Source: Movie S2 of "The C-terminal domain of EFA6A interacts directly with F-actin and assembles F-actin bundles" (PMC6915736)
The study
EFA6A is an exchange factor for the small G protein Arf6 and also affects the actin cytoskeleton. The authors test what its C-terminal domain (EFA6-Ct) does to actin, using purified proteins and transfected cells.

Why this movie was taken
It is the EFA6-Ct-treated partner of a control movie (Movie S1) without the protein. There are no cells: purified actin (typically 1.5 µM, 5% Alexa488-labelled and 5% biotin-labelled, which holds filaments near the coverslip) is imaged by TIRF microscopy in a flow chamber with methylcellulose. The matching kymographs give 6.44 µM EFA6-Ct. Bright signal is labelled actin; EFA6-Ct itself is not visible. Single panel, greyscale. The printed clock runs from 0 to 960 s over 97 frames, about 10 s apart. The length of the scale bar is not stated. Arrowheads 1i, 1f, 2i and 2f refer to filaments 1 and 2 (i and f probably mean initial and final, not stated); a further arrow marks another site chosen by the authors.

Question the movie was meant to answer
How do individual actin filaments grow and arrange themselves over time when EFA6-Ct is present?

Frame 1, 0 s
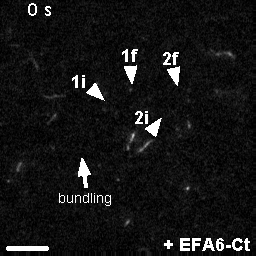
Purified actin is in the first phase of assembly here. Monomers must first form a small, unstable nucleus, which is slow. The nucleus then elongates, mostly at its fast-growing barbed end, at a rate set by the free monomer and by anything capping that end or binding monomers. At about 1.5 µM, bare barbed ends are known to add very roughly 10 to 20 subunits per second, some micrometres per minute. Biotinylated subunits tether filaments at points, and methylcellulose keeps the rest within the TIRF field while letting them swing and meet. The experiment asks whether EFA6-Ct, unseen in solution, changes elongation or holds filaments side by side. Methylcellulose can itself crowd filaments together, so the protein-free control matters.

Only about a dozen short, well-separated filaments and some spots, probably very short filaments or small aggregates, are present, so most actin is presumably still monomeric. Some filaments already have measurable length, so nucleation preceded clock zero. The two beside 2i are brighter than most, which could mean overlapping filaments or simply closer contact with the glass. No filament is distinguishable at the "bundling" arrow, and none yet spans 1i to 1f or 2i to 2f: those labels anticipate later growth and association.

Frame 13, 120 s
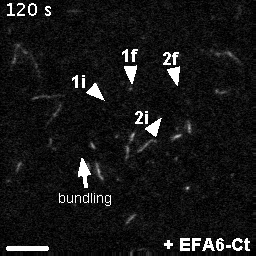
Actin is now elongating from existing ends while new filaments join the population, so free monomer is still plentiful and EFA6-Ct at this dose has not stopped assembly. The horizontal filament at the left lengthens mostly at its outer end, and its neighbour below roughly doubles, mainly at its upper end. Such one-sided growth fits barbed-end addition, though polarity is not labelled. Growth is uneven: the short filament near the left edge hardly changes, perhaps because its fast end is blocked or stuck to the glass.

Several filaments appear and then lengthen or brighten: one to the right of 2i, one at the upper left, and two near the "bundling" arrow. The filament just right of that arrow is first seen already elongated, so it may have formed in solution and settled into the TIRF field.

Convincing bundling is not yet visible. Two upper-left filaments meet at an angle, and a faint line beside the arrow may be a second filament lying roughly parallel to the brighter one, but they remain separate.

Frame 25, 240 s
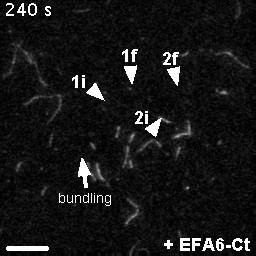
Elongation and new filament formation continue together, so monomer is still available and the growing network is starting to bring neighbours into contact. Filament 2 probably begins here: a spot at the 2i tip lengthens steadily into a short filament pointing away from it. Several others emerge nearby. The upper-left filaments extend at their lower ends by roughly a quarter of the scale bar, whereas the short filaments at the left edge and above the arrow barely grow, consistent with blocked or stuck ends.

Several contacts are end to end or angled. The left pair now forms an arch, and the pair right of 2i an L. Such joins could reflect growth into a neighbour, true annealing, or a single filament dipping out of the TIRF field. The central filament also gains a forked lower end, probably a second filament crossing or lying partly alongside.

Beside the "bundling" arrow, the faint parallel filament is now clearer and its brighter partner has lengthened downward. A gap remains, so they are aligned but not yet bundled.

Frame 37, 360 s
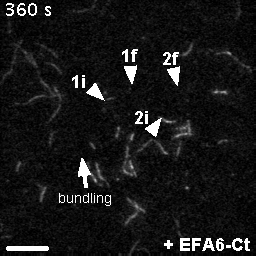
Elongation and new nucleation continue, so monomer is not yet limiting, and filaments now increasingly run into one another. Filament 1 becomes visible at the 1i tip by about 300 s and lengthens steadily at roughly 0.12 scale bar per minute. Filament 2 had been growing at nearly that rate, but from about 270 s it almost stops and gains only about a tenth of a scale bar over the interval, while the advancing ends of some left-hand filaments go further. Because all barbed ends share the same monomer pool, this spread suggests that some are hindered, perhaps by the surface or by EFA6-Ct; these frames cannot say which.

The lower V is now clearly two filaments, since one grows past the corner. An upper-left filament reaches the arch, the forked limbs close into a loop, and new filaments appear inside the L right of 2i. These are mostly crossings or end contacts.

The dimmer filament beside the "bundling" arrow brightens and both partners extend downward, lying closely parallel. A gap remains, so zippering is still unproven.

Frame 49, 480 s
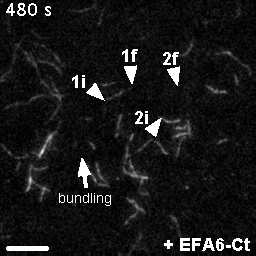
Actin is still assembling, and the first good candidates for side-by-side association now appear. Between about 440 and 460 s, a bright, straight rod replaces the faint short filament below the arch, then brightens further. At roughly two-thirds of a scale bar long, it appears far faster than neighbouring ends grow, so preformed filaments have probably settled into the TIRF field and joined it. Its brightness and thin, dim upper extension suggest overlapping filaments that end at different points. EFA6-Ct could be cross-linking them, but methylcellulose crowding or closer contact with the glass could contribute. A second bright segment forms just below, where several new filaments meet.

Filament 1 gains about 0.3 scale bar from its free end toward 1f at a steady pace. Filament 2 adds just over a tenth by about 390 s and then does not grow at all. Monomer therefore remains available, and the arrest belongs to that end: it may be capped, stuck to the glass or blocked by EFA6-Ct. Beside the "bundling" arrow, the two partners now meet at their lower ends, but their shafts stay apart, so this pair has not zippered.

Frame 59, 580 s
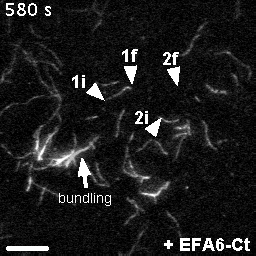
Actin is now being built into thick, multi-filament assemblies, by gathering existing filaments rather than by end growth alone. A second rod appears beside the first at about 490 s and brightens until the two form a V. Around 500 s a curved filament appears between the rods and the "bundling" arrow. It extends and its lower end brightens over the next minute. Then, within about 20 s, a much brighter structure with splayed ends spans more than a scale bar and covers the short filament at the arrow's tip. No barbed end here grows that fast, so filaments or a preformed bundle probably landed from solution and joined it; its haze suggests actin just above the glass. EFA6-Ct cross-linking would explain this, though methylcellulose crowding remains possible.

The same pattern recurs below, where a bright segment appears abruptly and gains a bent arm. Near 2f, two filaments grow toward each other and become one continuous line, as expected for end-to-end annealing, though overlapping ends would look the same.

Filament 1 reaches 1f at about 540 s and stops, where a small actin spot had sat since the start, so something on the surface probably blocks its end. Filament 2 stays arrested. The pair right of the arrow remains unzippered.

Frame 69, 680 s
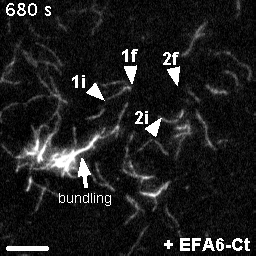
The actin assembly at the arrow is recruiting filaments in a burst and becoming a hub that links neighbours. Within about 20 s its shaft thickens and brightens sharply, and a thin strand reaches toward the long filament in the centre, meeting it by about 630 s. Filaments landing from solution probably supply most of this actin, since single ends grow far more slowly. The tight shaft with splayed ends fits filaments held side by side, as EFA6-Ct cross-linking would do, though crowding remains possible. By about 630 s a bright segment also joins the base of the left-hand rods, drawing the two clusters nearly together. Change then slows, although the saturated core could hide further additions.

Elsewhere, monomer still supports growth. Filament 2, arrested for about 200 s, starts again at about 590 s, regains its earlier speed, adds about a quarter of a scale bar and curves upward. Whatever held its end was therefore reversible. The short filament below 1i gains a similar length. Filament 1 stays stopped at 1f, while its upper neighbour has grown toward that tip. The pair right of the arrow begins to extend past its lower junction at about 600 s, but its upper shafts remain apart, so contact alone does not guarantee zippering.

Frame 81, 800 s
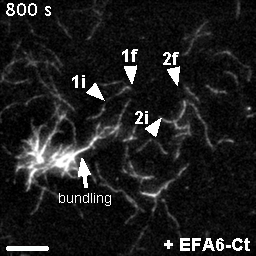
The actin clusters are merging into one continuous network, as growth and side-by-side association act together. By about 720 s a bright strand links the isolated rod at the lower left to the arrow assembly. The left-hand cluster then fills with radiating strands, which probably combine captured filaments and continued elongation. The shaft at the arrow stays tight while its far end opens into several strands reaching the central filament, as expected if lateral cross-links hold only part of their length. EFA6-Ct could supply those links.

The upper part of the right-hand rod changes from a wavy path to a straighter, brighter one, suggesting that neighbours align and zipper there. The short filament above the arrow lengthens and curves to meet it by about 760 s.

The lower bent arm gains roughly a third of a scale bar within about 20 s after 720 s, and more by 780 s. Single ends take minutes to grow that far, so the arm too probably captures preformed filaments. The pair right of the arrow instead grows at an ordinary pace until it meets the upper limb of the lower V, itself growing toward it, at about 740 s. Filament 2 adds about a quarter of a scale bar, so monomer remains available. Filament 1 remains stalled at 1f, so its end is probably hindered locally.

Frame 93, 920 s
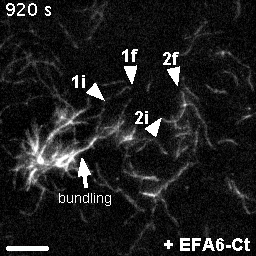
The bundled network is reorganising and capturing more actin while free ends keep growing. Around 840 s, strands appear beside the tip of the left cluster's right-hand rod. By about 860 s, the rod has become a smooth, thicker arc that splays toward 1i, one strand reaching the short filament below it. This is too fast for end growth alone, so the rod probably swung and zippered with filaments arriving from solution. Its old tip remains as a hazy patch, perhaps filaments left out of the new alignment. A bright, fuzzy knot also builds up beyond the far end of the arrow assembly, whose tight shaft persists, as expected for stable cross-links, possibly EFA6-Ct.

Filament 2 climbs roughly a fifth of a scale bar and still ends short of 2f; a separate filament to its right is the one that grows past that tip. Monomer is therefore not exhausted. From about 860 s a bright, forked pair of strands appears at the lower right, probably settling from solution. By 920 s the lower bent arm is beginning to brighten sharply. Filament 1 stays stalled. Long-standing actin dims across the field without filaments generally shortening, which suggests photobleaching rather than disassembly.

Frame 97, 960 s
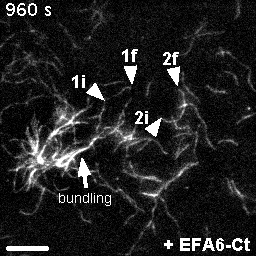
The bundled actin network keeps its main architecture to the end of the movie while one more burst of capture takes place at its edge. Between about 910 and 940 s the outer part of the lower bent arm brightens severalfold along its whole length and thickens, reaching a neighbouring filament. Monomer addition at an end cannot thicken a shaft, so filaments probably landed and lined up along it, as they seemed to do at the arrow. The knot beyond the arrow assembly also gains actin.

The tight shaft at the arrow and the arc beside it keep their positions, as expected if many lateral links hold each filament. Both now resolve into closely parallel strands that separate near their bases or tips, and the left-hand cluster resolves into a fan of curved strands. This detail sharpens together with the image grain across the whole field, so it reflects a less smoothed image rather than new assembly, and the strand reaching 1i may simply have become easier to see.

Filament 1 remains stalled at 1f. Filament 2 is still growing slowly toward 2f, so some monomer is left. EFA6-Ct therefore accompanies both continued assembly and lasting bundles, but attributing the bundling to it rests on comparison with the protein-free control.

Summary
Purified actin nucleates slowly and elongates from filament ends. Neighbours that touch can then be held side by side if something cross-links or crowds them. At 0 s about a dozen short, separate filaments were present. To about 440 s, actin assembled mainly as single filaments that lengthened, crossed or met end to end, while new ones kept appearing. From 440–460 s, bright rods appeared faster than ends were growing, so preformed filaments or small bundles had probably landed from solution. Between 500 and 580 s a thick assembly with splayed ends formed at the arrow. By 630 s it reached the central filament, and by 720–800 s the left-hand clusters had merged with it into a branched-looking network. Around 860 s one rod reorganised into a smooth arc, and at 910–940 s the lower bent arm thickened abruptly. Single filaments still grew: filament 1 reached 1f at about 540 s, then stopped; filament 2 paused from about 390 to 590 s, then grew toward 2f to the end. At 960 s the tight shaft and arc persisted, so these bundles were stable for minutes.

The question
The movie answers well when set beside the actin-alone Movie S1. Growing ends advance about 0.11–0.13 scale bar per minute for filaments 1 and 2 while they grow, and about the same for the two marked control filaments. EFA6-Ct therefore neither blocks nor obviously slows elongation, though two filaments per movie could hide a modest effect.

Filaments also gather into thick, lasting bundles, shown best at 580, 800 and 960 s by tight shafts that split into strands. Bundling is local: many filaments elsewhere stay single. In the control, filaments stay mostly single or loosely side by side until about 780 s, then form bright junctions and short thick segments. Very bright actin covers roughly twenty times more area with EFA6-Ct at 600 s, but only about two and a half times more at 960 s. EFA6-Ct is thus associated with earlier and larger bundling rather than being strictly required for it.

Causation remains unproven, because the protein is invisible and only one field per condition is shown. Methylcellulose alone can bundle actin above about 0.2% at higher actin concentration (PMC2443286), and its concentration here is not stated.

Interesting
First, bundles enlarge in abrupt steps, notably just before 580 s and again at 910–940 s. A bundle may capture preformed filaments more readily than single filaments pair up, perhaps because cross-linker concentrates there. Capture is likely; the cooperativity is a guess. Adding prepolymerised actin in a second colour and labelled EFA6-Ct would test both.

Second, the left-hand cluster becomes a fan of strands radiating from bright foci (800–960 s). The foci could be aggregates that anchor or nucleate filaments, or places where bundles collect. I am fairly sure of the geometry but not of its cause. Labelled EFA6-Ct and polarity marking by two-colour elongation would separate these.

Third, ends switch between normal growth and complete arrest. Filament 2 pauses for about 200 s and then resumes at nearly its old speed; filament 1 stops where an actin spot already sat. Reversible capping, surface sticking or local EFA6-Ct binding could explain the pause. The two marked control filaments show no such long pause, but another control filament hardly grows for minutes, so arrest is not peculiar to EFA6-Ct. Comparing pause frequency across EFA6-Ct doses and tether densities would help.

